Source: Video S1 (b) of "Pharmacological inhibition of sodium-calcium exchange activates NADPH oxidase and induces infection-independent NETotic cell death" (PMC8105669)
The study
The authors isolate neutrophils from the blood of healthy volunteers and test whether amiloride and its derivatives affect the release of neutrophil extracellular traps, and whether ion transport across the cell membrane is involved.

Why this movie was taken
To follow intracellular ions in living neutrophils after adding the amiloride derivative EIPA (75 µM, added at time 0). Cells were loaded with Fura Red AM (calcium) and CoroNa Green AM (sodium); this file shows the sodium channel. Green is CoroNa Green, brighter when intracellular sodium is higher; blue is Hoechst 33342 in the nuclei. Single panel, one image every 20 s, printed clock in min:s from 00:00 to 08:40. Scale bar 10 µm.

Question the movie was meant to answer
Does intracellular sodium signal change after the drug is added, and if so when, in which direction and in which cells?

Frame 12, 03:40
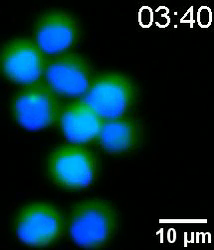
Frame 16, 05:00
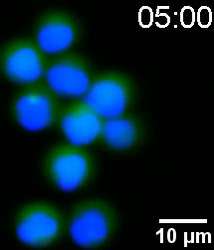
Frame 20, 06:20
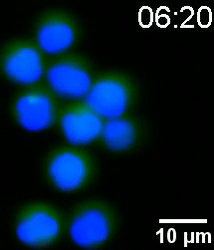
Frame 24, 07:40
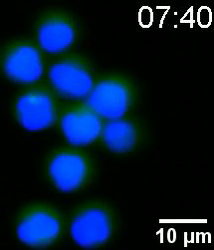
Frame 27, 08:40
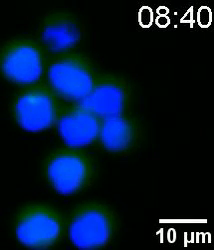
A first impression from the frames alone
Three cluster neutrophils lose dye signal abruptly, one after another. Seen: after minutes of smooth shared decline, the topmost and upper bright cells drop sharply by 08:20 and the lower bright cell by 08:40, while the bottom pair and the loosest cell keep their slow course. Two of the three are touching neighbours, and all three are in the cluster rather than among the separate cells. Inference: staggered membrane permeabilisation with dye escape is likelier than an instant sodium fall. Starting brightness does not predict failure, because the very bright loosest cell survives. Spread between neighbours is only a guess with three cells.

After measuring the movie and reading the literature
EIPA-treated neutrophils abruptly lose both ion dyes
About eight minutes after the drug EIPA, three of ten human neutrophils in one filmed field suddenly lose signal from both their sodium dye and their calcium dye, and two of the three nuclei change shape, which fits leaking or bursting cells better than a real fall in sodium.

Untested first: nothing in this field reports membrane integrity directly, only one EIPA field exists, and the ionomycin film ends at three minutes.

Seen: three of ten neutrophils lose green sodium-dye signal in one 20 s step, the topmost and upper bright cells at 08:20 and the lower bright cell at 08:40 (63->25, 89->39, 93->60). The other seven keep their course. The companion film mmc1 shows the same cells in the calcium dye Fura Red, and all three fall there as well (81->24, 148->83->55, 109->41). The topmost nucleus is unchanged when both dyes go, then breaks up one frame later; the upper bright nucleus shrinks by 27%; the lower bright nucleus hardly changes. Steady neighbours and background exclude rescaling.

Inferred: the membrane becomes permeable and dye escapes. A cell open to high outside sodium should brighten if it kept CoroNa Green. Against this, both dyes also move as a sodium fall with calcium rise would move them, only the topmost cell becomes nearly empty, and no halo of released dye was found. I put permeabilisation at 82%.

Controls: with re-run tracking, 0 of 14 presumed vehicle cells and 0 of 9 MIA cells show a sustained loss; single-frame dips there recover at once. The same run finds two of the three EIPA events, the third being the last-frame one. Absence under MIA, a drug said to act alike, counts somewhat against generality, so the claim covers this EIPA field only. Spread between neighbours is unsupported (p=0.28).

The paper's text describes sodium falling and calcium rising from 3 min and does not mention dye loss in the passages read. Yet Fig. 3b appears to use this topmost cell: at 9 min it is almost black in both dyes with a fragmented nucleus, and the 9 min merges look exchanged between rows. The slow decline starts minutes earlier in all cells, so these events do not overturn the main result; they warn that the last minute of averages may include emptied cells. Fig. 1 shows DNA-dye entry only at 5 h; the fall of Fluo-4 after 5 min in Fig. 2b is ambiguous.

The nearest known result is indicator loss after a calcium rise in histone-killed neutrophils (PMC7366688); membrane rupture ending NETosis is also known (PMC6138659). What remains is a new case. A calcium surge just before failure is visible in one of three cells and may be channel order. Repeating the film with an impermeant DNA dye, an inert cytosolic dye and the Fura Red 405/559 ratio would decide.

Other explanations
1) Real ion change (sudden Na fall plus Ca rise), about 8%. For: direction of both dyes; incomplete loss in 2 of 3 cells. Against: Na would have to leave against its gradient within 20 s, coincident with nuclear collapse in 2 of 3.
2) Detachment, rolling or focus loss, about 8%. For: topmost nucleus ragged on frame 27; upper bright nucleus changes outline at frame 26. Against: topmost nucleus unchanged in area (535->539 px) on the frame when both dyes vanish; neighbours sharp.
3) Bleaching, rescaling, compression or splice, about 2%. Against: cell-specific, seen in two files, steady neighbours and background.
Causes of the lysis, not alternatives to it: drug toxicity, or light plus drug plus dyes (405 nm excitation). Presumed vehicle cells survive, so light alone is insufficient; light with drug is untested.
4) Contact-spread death: cannot be tested with 3 events.

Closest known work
Nearest: PMC7366688 (opened in part). Same: in dying neutrophils Fluo-4 rises, then falls, explained by 'breakdown of the cell membrane to release Ca2+ and Fluo-4'. Differs: histone trigger, longer course, no sodium dye. What is left as new is narrow: the event in EIPA-treated neutrophils at 8 min, in two dyes at once, in a cell used as the published ion-change example.
PMC6138659 (opened in part): PMA NETosis ends in membrane rupture at about 116 min.
PMC5045488 (opened in part): CoroNa Green leaks from cells, gradually.
PMC7118118 (opened in part): EIPA makes tumour spheroid cells propidium iodide-positive over days, independently of NHE1.
PMC10980821 (opened in part): density-dependent local spread of NETosis; not supported here.
PMC8289853: listing only. PMC7132277: could not be opened.

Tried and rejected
First step detector missed the upper bright and lower bright green drops; replaced by wider linking, which still missed the last-frame lower bright event. Its >30% flags in vehicle (2) and MIA (1) recovered on the next frame and were rejected as tracking slips; a further mmc1 flag (143->97 at frame 3, left-edge cell) is an early move near the image edge, not a late loss. Pixel matching of Hoechst between mmc1 and main failed on alignment; nuclear-area traces (760->554 and 771->532 at frame 26) were used for synchrony. No released-dye halo was found in the background, so escape is not seen directly. A small MIA cell loses Fura Red by repeated modest steps (113->82, 93->71), not counted. Clustering and brightness tests gave no support. Whether the slow shared decline is also leakage was not resolved.

